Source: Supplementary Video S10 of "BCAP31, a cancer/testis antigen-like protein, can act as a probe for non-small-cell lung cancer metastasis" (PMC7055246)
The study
The authors lower or raise the level of BCAP31, a protein of the endoplasmic reticulum, in three cultured human lung cancer cell lines (A549, PLA-801D and GLC-82) and measure cell movement, shape and growth.

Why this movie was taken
It is one of 23 recordings covering each cell line and each treatment. By the order in the legend, S10 is the parental PLA-801D line, with no transfection listed. Living, unlabelled cells were filmed with a HoloMonitor M4 digital holographic microscope (low-power 635 nm laser). There is no fluorescent marker. The single panel is a tilted perspective view; the grey scale, 0 to 12 µm, appears to show optical thickness or height, brighter meaning thicker. The horizontal scale bar is 200 µm. The methods give one image every 15 min for 96 h; no clock is visible in the frames supplied, so the real time covered by this file is unsure. Many frames are repeats (311 frames, about 63 distinct).

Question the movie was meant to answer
How do unmodified PLA-801D cells behave over time, in position, shape and thickness?

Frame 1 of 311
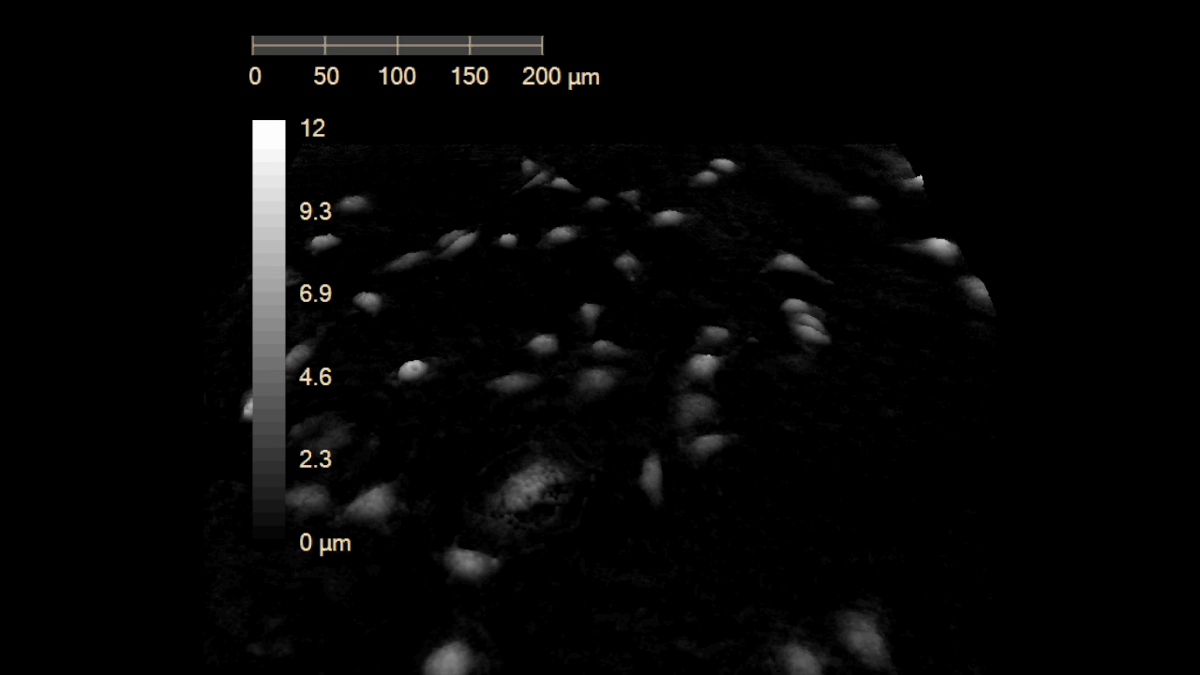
These PLA-801D lung cancer cells are attached to the culture surface as a sparse population, with most cells sitting alone or in small groups and much open substrate to move or divide into. An adherent cell of this kind spreads by pushing out a thin, actin-driven edge and gripping through integrin adhesions, while actomyosin contraction pulls the body and rear along. The nucleus and the surrounding organelles, including the endoplasmic reticulum where BCAP31 resides, usually make the thickest part. Contrast here comes from the phase delay of light through each cell, so brightness combines height with how densely the cell is packed.

With no transfection listed, this film should give the baseline against which altered BCAP31 levels are judged. The cells already vary in shape: many are low domes, some taper to one or two points, suggesting polarity, and a few are compact and bright, so probably less spread or rounding for division. Three cells lie pressed together in a row, perhaps recent relatives or simply neighbours in contact. One unusually broad cell has a thick centre and a thin, pitted margin; it may be a giant, vacuole-rich cell, even allowing for perspective enlarging the nearer cells. A single frame cannot show which cells are migrating.

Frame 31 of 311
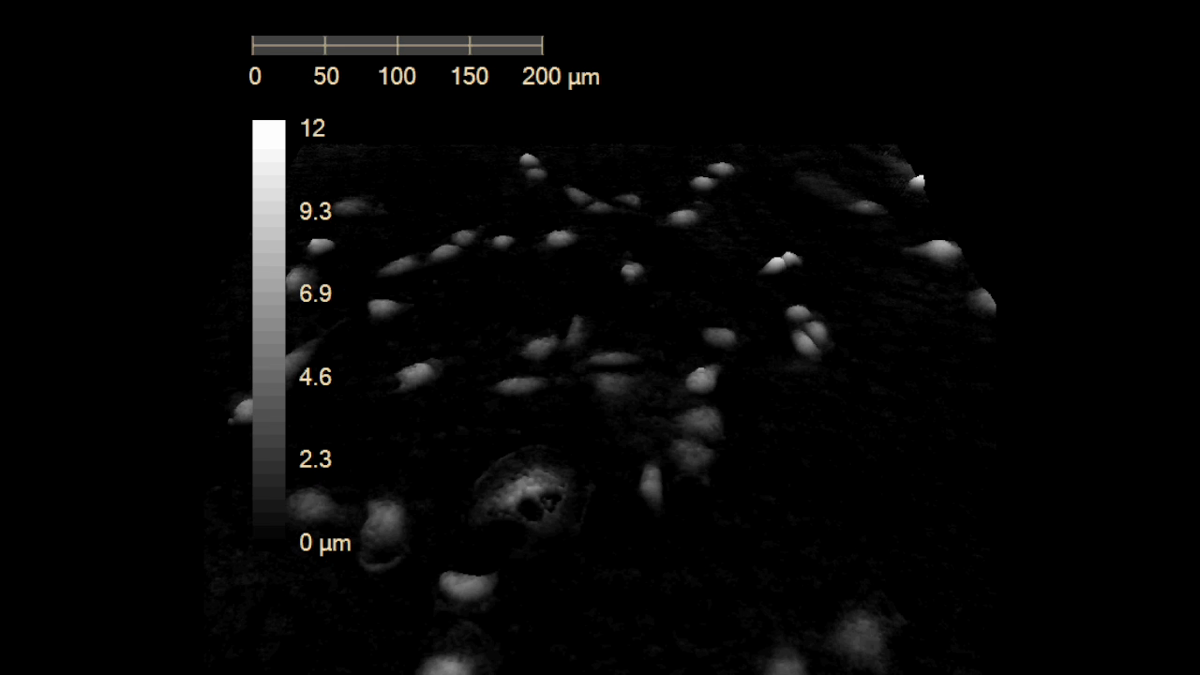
One cell completes a division here, while its neighbours mostly crawl and reshape. The tapered cell behind the row of three draws in its tips, becomes a compact, very bright body, then resolves into two touching bright bodies. This fits mitotic rounding, in which adhesions loosen and cortical actomyosin stiffens, followed by cytokinesis; the daughters are just beginning to lengthen. Not every compact cell was dividing, though: the bright, dimpled one flattens and elongates without splitting, so it was probably only poorly spread.

Near the giant cell, another cell pushes out a thin sheet with a thickened, curved rim, and its body stretches after it, as expected of an actin-driven lamellipodium with a ruffled edge. The three pressed cells rearrange into a cluster but stay together, so they probably still adhere. In the giant cell, many small pits give way to a few larger ones, suggesting fusing or swelling fluid-filled vacuoles, although gaps through its thin region remain possible.

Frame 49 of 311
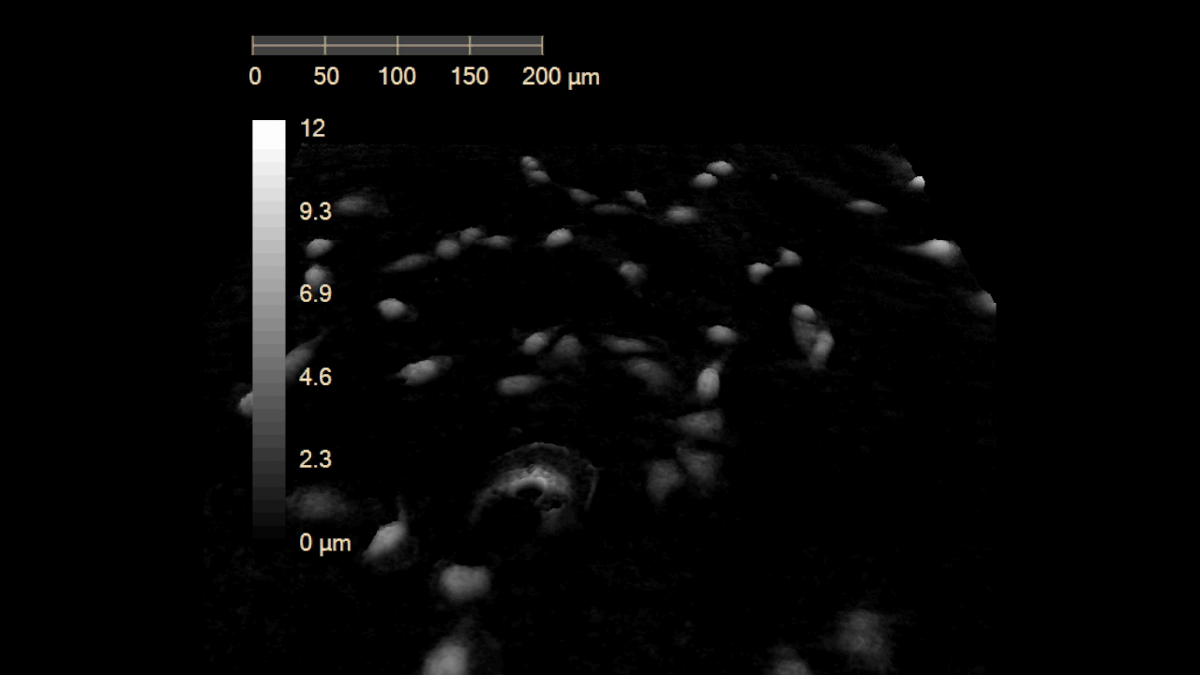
The new daughter cells finish parting and begin to respread. Their bright bodies move from touching to clearly separate and grow dimmer, as expected when cortical tension falls and adhesions reform after mitosis. No other cell clearly divides.

Elsewhere, crawling dominates. The cell that had pushed out the ruffled sheet now has a compact, thicker body nearer that front and a thin tail behind, fitting a forward-pulled body with a rear that is slow to detach. The spindle cell beyond the giant one broadens, thins and comes up against two neighbours. The three clustered cells slide and lengthen without dispersing.

The giant cell shifts its thick mass into an arch behind a broad, scalloped margin, so it is probably extending an actin-rich lamella on that side. The large pit now nearly merges with a dark area on the opposite side. That weakens my vacuole-fusion reading: very thin cytoplasm or an actual gap is at least as likely, though failed phase reconstruction could also darken it.

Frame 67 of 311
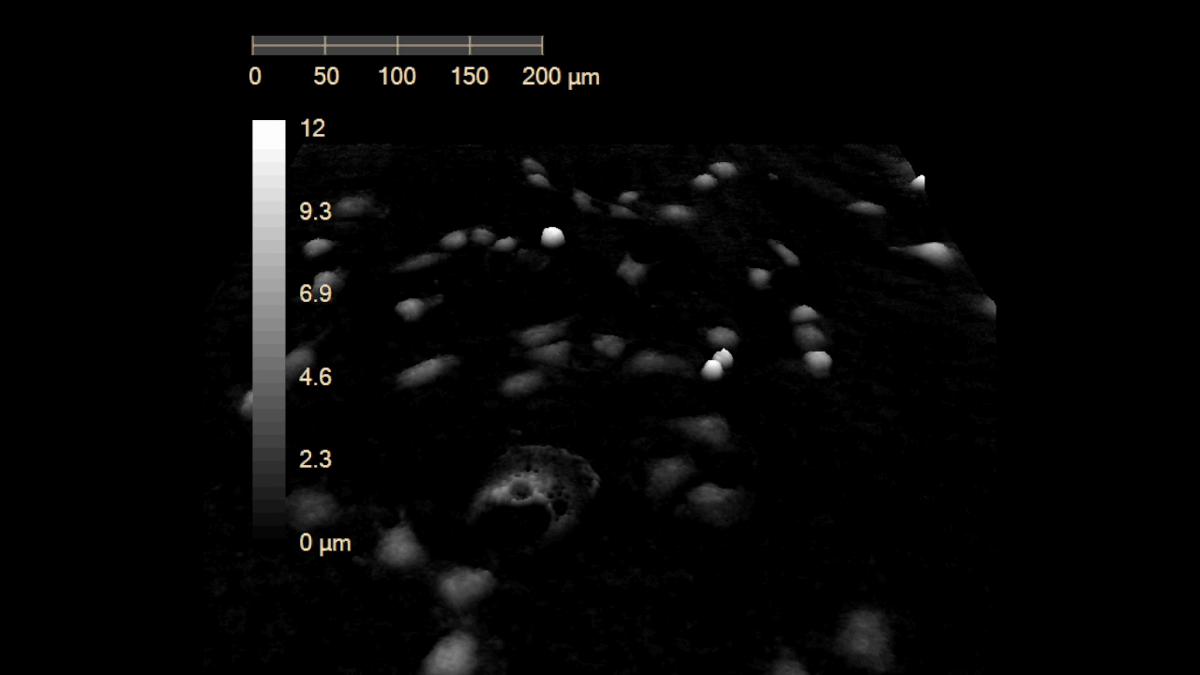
A second cell divides in this interval, and another probably enters mitosis. The elongated cell beyond the three flat cells beside the giant one pulls into a very bright dome, lengthens, then resolves into two touching bodies. That order fits rounding, anaphase elongation and cytokinesis. Both daughters are still bright and compact, so they have not yet respread. Farther back, a modest dome becomes bright and round and stays so, but has not split, so mitosis is likely rather than shown.

The crawler near the giant cell loses most of its tail and becomes broader and dimmer, as expected once rear adhesions release. The three flat cells spread apart, loosening their contacts.

In the giant cell, the central pit opens into the large dark area, then a round pit with a grey floor and complete rim appears, alongside several smaller ones. A grey floor means material is present there, which favours a vacuole over a hole, though the large dark area remains unexplained.

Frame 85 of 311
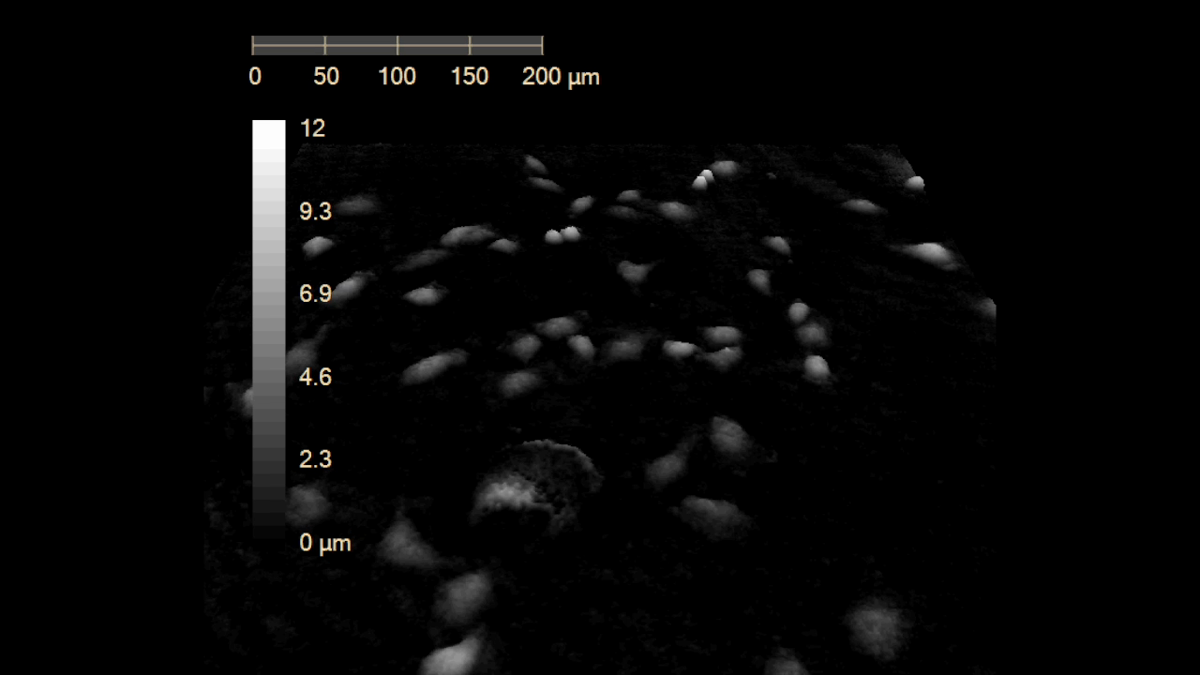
The population keeps proliferating, with two more cells dividing and an earlier pair respreading. The round dome at the back, which I called only a likely mitosis, splits into two bright bodies, confirming it; they dim slightly but stay compact and close. Farther back, a low cell rounds up, brightens and then splits into two touching bodies. That rounding is brief relative to the long flat phase before it, as expected for mitosis. The daughters beyond the flat trio dim, and one stretches away from its sister before shortening into a separate body, probably as new adhesions let it pull free.

In the giant cell, the grey-floored round pit disappears abruptly, and thick material gathers into one mass beside a thin lamella with a smoother rim. A vacuole could have emptied or collapsed, but cytoplasm shifting over it would look similar. Two domes near the dividing back cell now form one long profile; close contact or overlap is likelier than fusion.

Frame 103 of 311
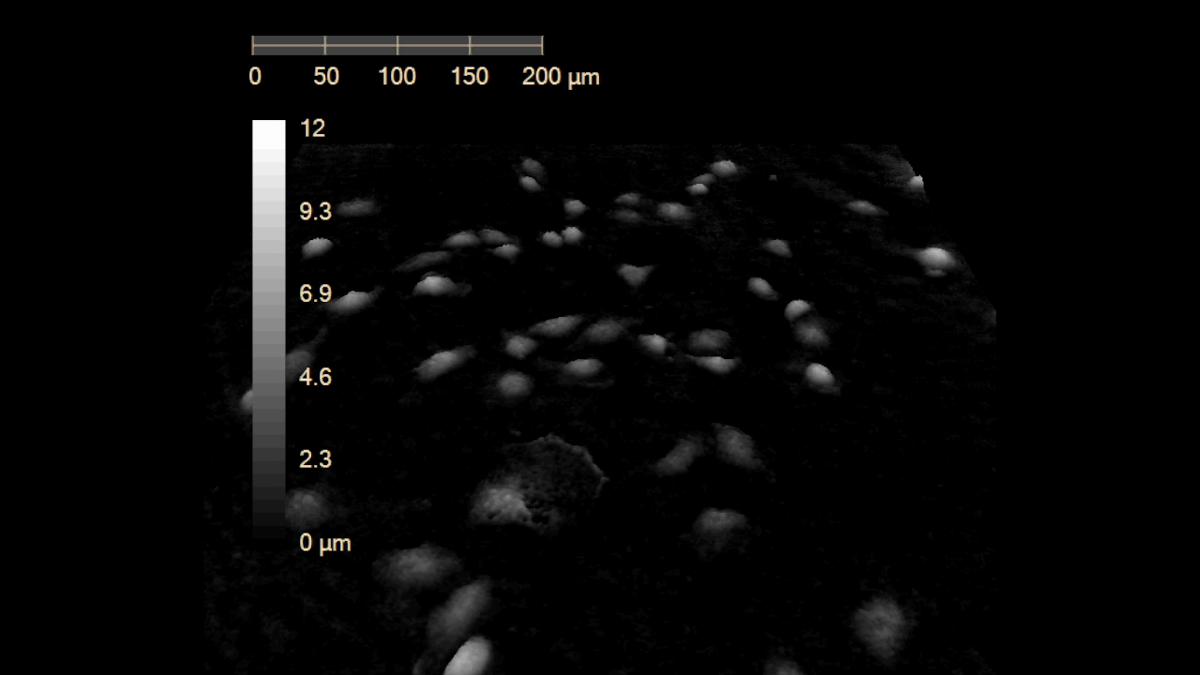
Migration and reshaping dominate this interval, and no cell clearly completes a new division. The farthest-back daughters dim markedly and begin to flatten, so adhesion is probably recovering after mitosis; the nearer pair stays compact and close together. The long profile beside that pair separates into two domes without either rounding up, which supports contact or overlap over fusion.

The giant cell's thick, probably perinuclear, mass extends into the dark bay beside it, while the thin sheet opposite pushes out to an angular edge. The bay closes gradually from its edges, so it was more likely a concave margin or very thin cytoplasm than a vacuole. Small pits persist next to the thick mass, changing size, as vesicles or thin spots might.

In front of it, the triangular cell withdraws its point and broadens into an oval, probably releasing a rear adhesion. The long, bright cell near the far side contracts into a thicker dome, possibly entering mitosis, but it has not split.

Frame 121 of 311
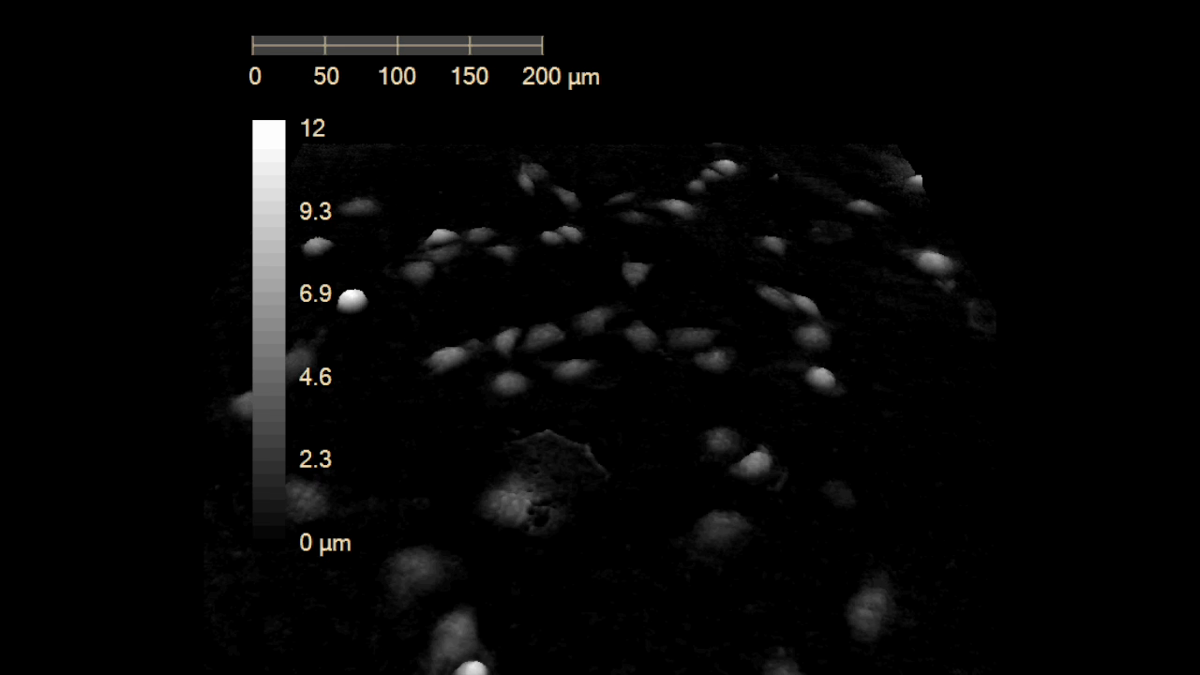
Two cells round up strongly, and both are probably in mitosis, but neither visibly divides. The cell nearest the viewer contracts in one recorded step from a long body about 8 µm thick into a dome of about 12 µm, the thickness reached by the cells already seen to divide. In the next step the visible dome is about a fifth narrower but hardly thinner. That is the change expected when a sphere gives way to one of two daughters, so this cell probably divided with its sister hidden beyond the view's edge. The elongated cell behind the height scale becomes a bright sphere only at the end, within one recorded step, as expected when adhesions loosen and cortical tension rises.

Weaker rounding is poor evidence: a small cell behind the giant one compacts and brightens, then becomes tapered again without splitting. Nearby, a crawling cell bends, trails a thin tail and shortens, probably as its rear detaches. Farther back, a bright tailed cell compacts, then flattens and joins a small group.

The flat pair beside the giant cell loses its stretched shape; one member thickens and leaves a thin fringe, perhaps residual attachment. Beside the giant cell's thick mass, pits enlarge and partly merge while its lamella persists, so vacuoles or thinning cytoplasm both remain possible.

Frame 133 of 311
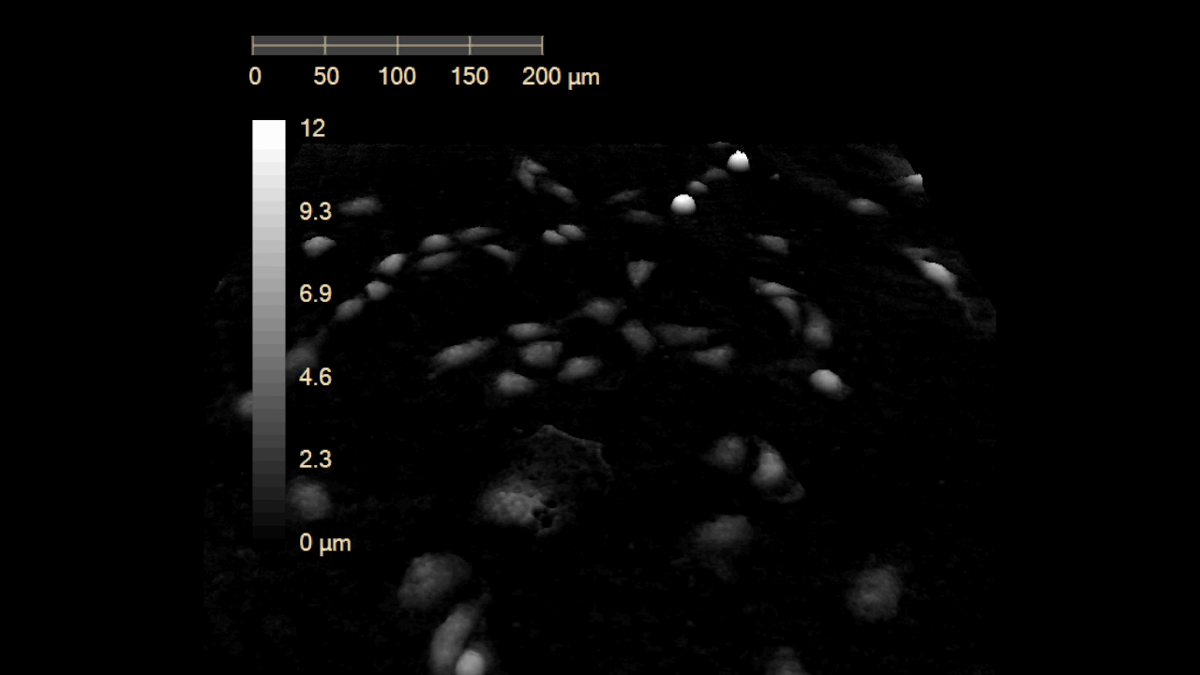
Proliferation continues: the sphere behind the height scale splits into two bright bodies, confirming the mitosis suspected earlier. The daughters first touch, then separate, dim and lengthen within one recorded step, as expected when cortical tension falls and adhesions reform. Two cells at the far back round up one after the other into bright domes; both are probably entering mitosis, but neither has split. The cell nearest the viewer falls from above 10 µm to about 7 µm thick, as a respreading daughter would, although no sister comes into view.

The bright, tapered cell at the far side changes its grip: a thin strand reaches from one end toward its neighbour at the view's edge, while its other end begins to draw out into a curved rim. It is therefore attached and protruding.

In the group behind the giant cell, the small tapered cell flattens and slides past its neighbour, so these contacts allow rearrangement. The thickened cell beside the giant one stretches toward its thin fringe, which broadens; an advancing lamella now seems likelier than residual attachment. The giant cell's pits shift while its lamella persists, leaving their identity unsettled.

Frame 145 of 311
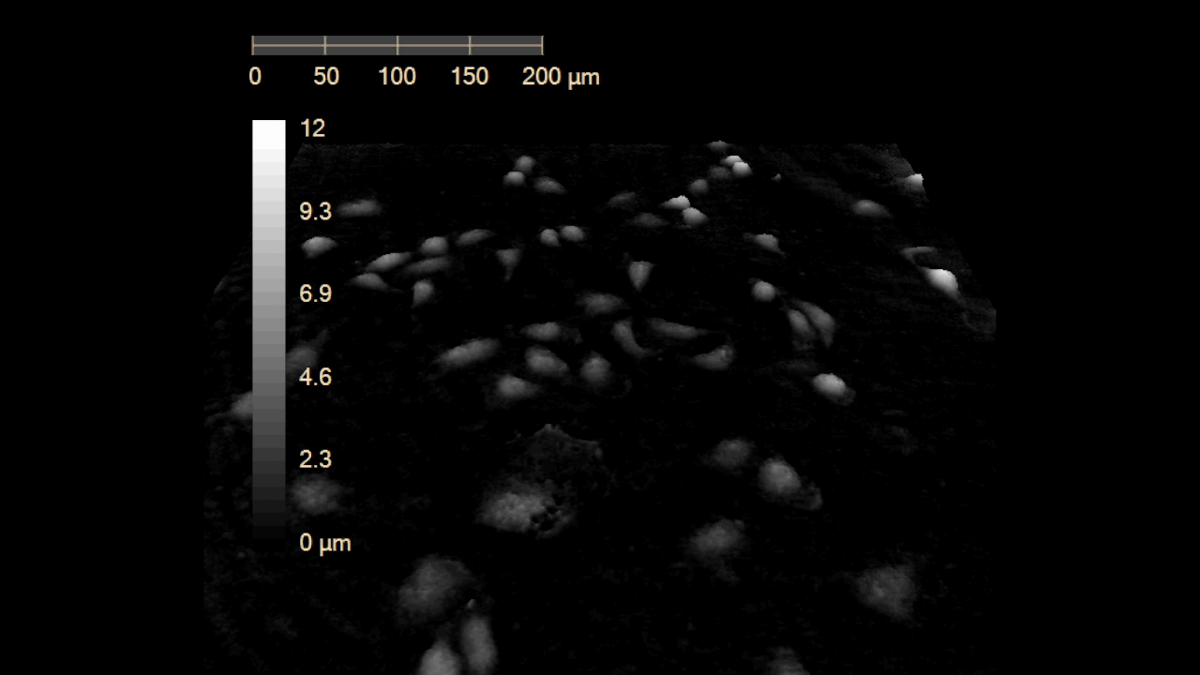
Both suspected mitoses at the far back are now confirmed: each bright dome resolves into two touching bodies in the same recorded step. The nearer daughters then move apart, dim and lengthen, while the farther pair stays compact, so sisters re-adhere at different rates. Two neighbours dividing together is not evidence of a shared trigger.

The bright far-side cell protrudes and thickens at once. One end draws out into a curved, bright rim around a very thin sheet, probably a ruffled lamella, while the body rises from about 9 to 11 µm, so material is gathering centrally even as the edge stays out.

Behind the height scale, two cells that are probably the recent daughters shift and draw apart, one becoming tapered, as expected once adhesion and crawling resume. The cell nearest the viewer lies as a long, thinner profile beside its elongated neighbour, so it has respread. One slender cell in the group of three contracts to a modest dome, without the brightness of the mitotic cells.

Beside the giant cell, the thickened cell's body advances and its fringe narrows, supporting a lamella leading the body. The giant cell's own sheet grows fainter with a less distinct rim, suggesting thinning or weaker ruffling.

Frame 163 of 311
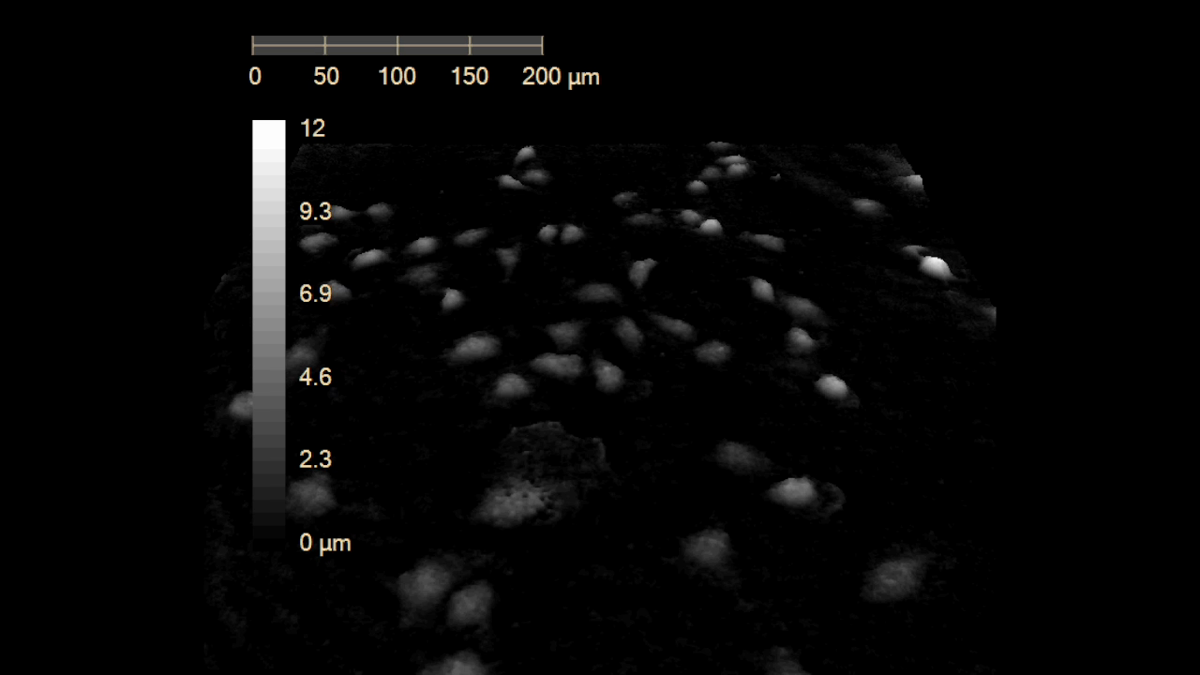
The cells keep proliferating, and one division runs its whole visible course here. A flat, elongated cell at the far back, beside the height scale, rises from about 4 to nearly 12 µm in one recorded step, splits in the next, and its daughters then move apart, dim and flatten back to under 5 µm. The long flat phase followed by brief rounding and fast re-adhesion fits a normal mitosis. The farther of the two earlier back pairs now dims too, so its respreading was delayed rather than blocked.

Elsewhere, cells crawl and change neighbours. The bright far-side cell starts to draw its curved rim back toward a still thicker body. A small cell leaves the group behind the scale, and the two slender cells in the group of three separate. Behind the giant cell, two neighbours touch through a narrow contact, then part, so their adhesion is probably weak.

The thickened cell beside the giant one sends out a curved, thin-edged lamella again, so its protrusion comes in cycles. The giant cell's sheet also broadens and regains its rim, which weakens my suggestion of thinning. Its larger pits give way to smaller scattered ones, consistent with shrinking vacuoles or cytoplasm refilling thin spots.

